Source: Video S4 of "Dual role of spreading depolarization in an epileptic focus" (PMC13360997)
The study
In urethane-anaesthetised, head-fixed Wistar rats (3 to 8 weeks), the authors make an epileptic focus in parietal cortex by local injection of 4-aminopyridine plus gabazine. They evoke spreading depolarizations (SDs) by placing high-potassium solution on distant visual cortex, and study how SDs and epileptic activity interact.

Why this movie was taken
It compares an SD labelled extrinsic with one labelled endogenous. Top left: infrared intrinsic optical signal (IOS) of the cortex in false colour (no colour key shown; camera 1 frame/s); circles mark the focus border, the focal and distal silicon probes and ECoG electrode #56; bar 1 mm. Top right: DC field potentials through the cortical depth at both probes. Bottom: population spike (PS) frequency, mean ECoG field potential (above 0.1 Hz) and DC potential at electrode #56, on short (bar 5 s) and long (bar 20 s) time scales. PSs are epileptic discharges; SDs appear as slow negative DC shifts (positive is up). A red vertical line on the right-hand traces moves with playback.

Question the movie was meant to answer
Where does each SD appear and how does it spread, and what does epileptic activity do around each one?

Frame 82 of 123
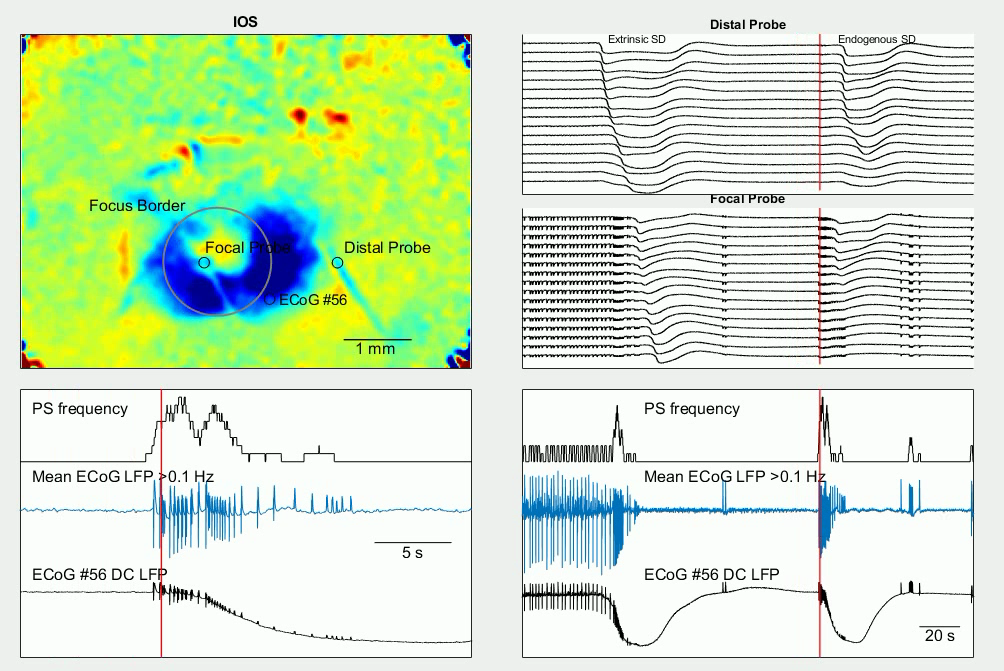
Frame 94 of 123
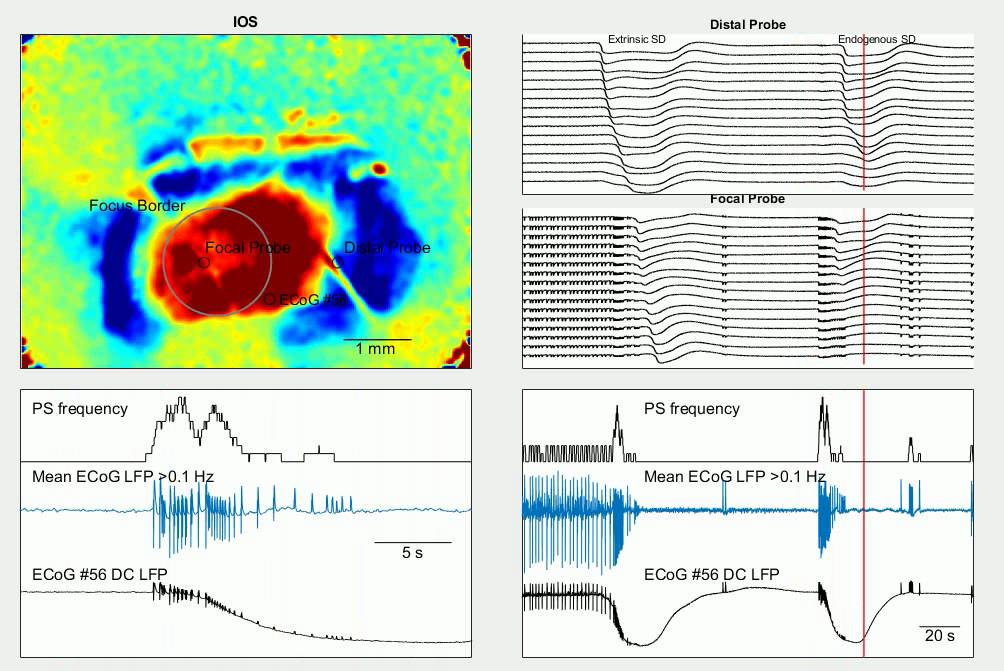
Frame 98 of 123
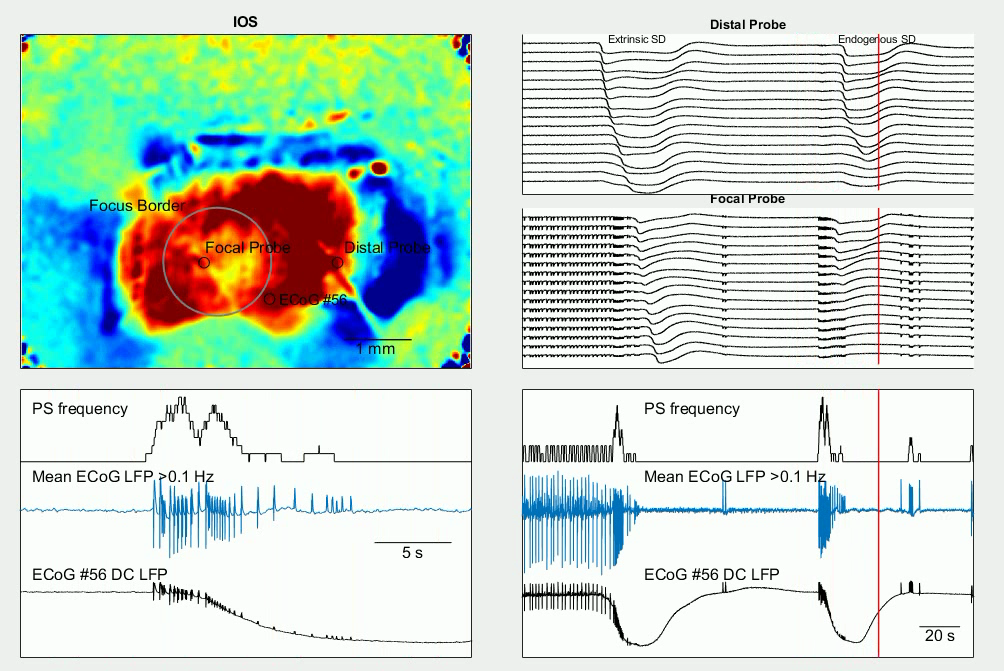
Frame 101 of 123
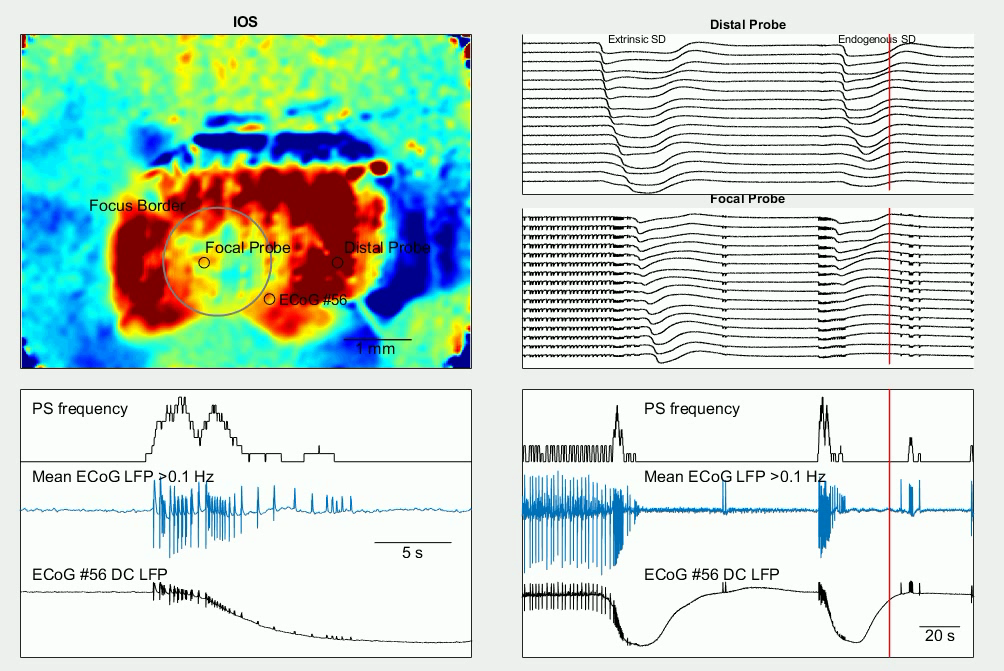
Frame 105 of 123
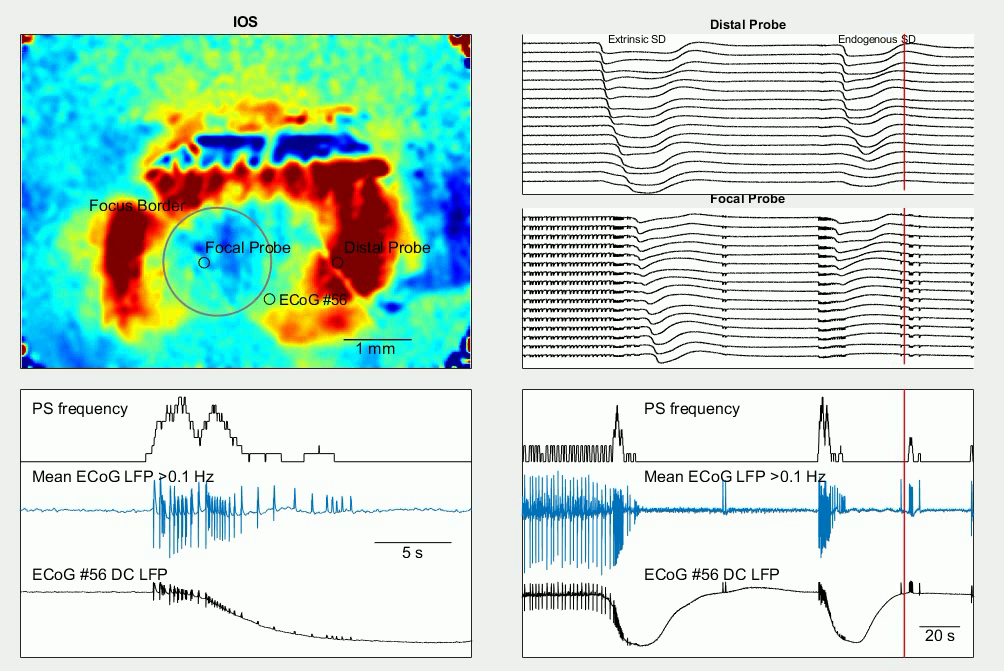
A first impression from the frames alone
The endogenous SD is confined to superficial layers in the focus but descends further in distal cortex. Frames: at the focal probe only about the upper half of the traces make a large negative shift. At the distal probe the same SD runs progressively into lower traces, although more weakly than the extrinsic SD. Inference: general refractoriness after the extrinsic SD about 100 s earlier is an incomplete explanation, because distal cortex was also recently invaded. Deep focal cells may be protected by drug distribution, prior discharging or longer refractoriness, since they depolarised late in the first SD.

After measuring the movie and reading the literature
Second depolarization wave stays shallow, especially in focus
In one recording from one rat, a second wave of silencing that arose in the epileptic focus, about 100 seconds after a first, full-depth wave, took over only the upper half of the cortex there and reached deeper, though still not the bottom, at the second probe roughly 2 mm away.

Limits first: this is one endogenous wave in one rat, none of the four other movies has a depth probe, and the tests that would separate causes cannot be run on this material.

A spreading depolarization usually enters cortex from the top and works downward. Here a first, potassium-evoked wave produced a front on all 16 focal channels. About 97 s later a second wave arose in the focus, with a seizure. The first reader said it was shallow in the focus and deeper at the distal probe. That is correct.

On focal channels 1-7 the second front is 78-97% as steep as the first, on channel 8 54%, and on channels 9-16 it is absent (6% or less). The same electrodes had recorded the first wave. Deep channels kept discharging 4-5 s longer than channels 2-5. At the distal probe the front steps down to channel 12 about 8 s after the top. Channels 13-16 reach only 26-28% of their first slope, and on channels 15-16 the late steep step is lost while an early slow dip remains. I read that dip as passive field spread; weak invasion is not excluded. So the wave is partial at both probes, more so in the focus.

The first reader argued that general refractoriness is an incomplete explanation. The evidence is mixed. Against that argument, distal cortex also failed at depth, and the sites were not equally recovered: 90-94 s for deep focal channels, 117-118 s for the distal channels that were re-invaded. In its favour, superficial focal channels were re-invaded after only 97 s while deep distal ones failed after longer, and the paper's pooled distal waves are full depth although they came in clusters. Drug distribution, deep discharging and longer focal refractoriness are all untested.

Both ingredients are published. The source reports that waves in the focus are often interrupted in middle layers, with probability falling at depth there and staying 100% distally (24 waves, seven rats). The Fig S4 legend says these depth traces are plotted, without comment on stop depth; the image could not be opened. PMC10676372, in non-epileptic rat cortex, states that the first wave of a cluster is typically full and later ones increasingly partial.

The best reading, about 60%, is a partial second wave whose floor was raised further in the focus. What remains unstated in what I read is the outward deepening of a focus-born wave, in a single event. Focus-born waves without a predecessor, and evoked pairs at the same interval, would decide it.

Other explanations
1. Origin effect: a focus-born wave starts shallow and deepens outward. For: deeper at the far probe, concentric IOS ring, and pooled distal extrinsic SDs are full whereas this one is not. Against: only two depths sampled in one event after a full SD. 15%.

2. Refractoriness alone. For: shorter focal interval, distal truncation. Against: pooled focal/distal difference and full distal SDs in clusters. 10%.

3. Focal resistance or drug distribution alone. For: pooled focal deep failure; weak focal channels 7-9 even in the first SD. Against: 16 of 16 focal channels had a front in the first SD under the same drug, and distal deep channels were truncated too. 8%.

4. Ongoing deep discharge protects deep cells. For: channels 12-16 fire 4-5 s longer. Against: deep discharge outlasted superficial discharge before the full first SD as well; cause and consequence cannot be separated. 4%.

5. Artefact or electrode depth. The same electrodes recorded the first SD, so depth cannot explain loss between SDs; it could shift the focal/distal comparison by a few channels, and no histology is available. As sole cause 3%.

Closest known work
Nearest: PMC13360997 (the source, opened). Same: SDs interrupted in the focus and full depth distally, pooled over 24 SDs in 7 rats. Differs: analysed as extrinsic SDs; this endogenous profile is plotted (legend of S4) without comment on depth.

PMC10676372 (opened, targeted passages). Same: partial superficial SDs, more frequent later in a cluster, barrier between superficial and deep layers, deep activity spared. Differs: potassium-evoked SDs, no epileptic focus.

Not opened, openings seen only: PMC13285254 (seizure-to-SD, hippocampus), PMC13607438 (multifocal SD after generalized seizures); neither opening mentions cortical depth. The source's refs 17, 50, 51 and its bioRxiv version were not opened; a search did not return the preprint.

Left as new: only the detail, in one event, that a focus-born SD stopped deeper away from its source and was truncated at both probes.

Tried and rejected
1. Dead or reference channels: rejected, 16 of 16 focal channels show a front in the first SD. 2. Seizure DC step mistaken for SD: separated by measuring slope and fall after the seizure step; channels 9-16 give nothing. 3. Slow distal shift on channels 13-16 counted as full invasion: rejected, because in the first SD channels 15-16 show the same slow step followed by a separate steep one; weak invasion not excluded. 4. Retracking overlapping distal traces failed on several channels; values discarded. 5. IOS for timing: not used. A ring is already visible at frame 82 although focal DC falls near x 836, about frame 86-87; early IOS may be seizure-related or the panels offset. 6. Other movies as replicates: no depth probes. 7. Simple refractory-interval rule: contradicted by a check.

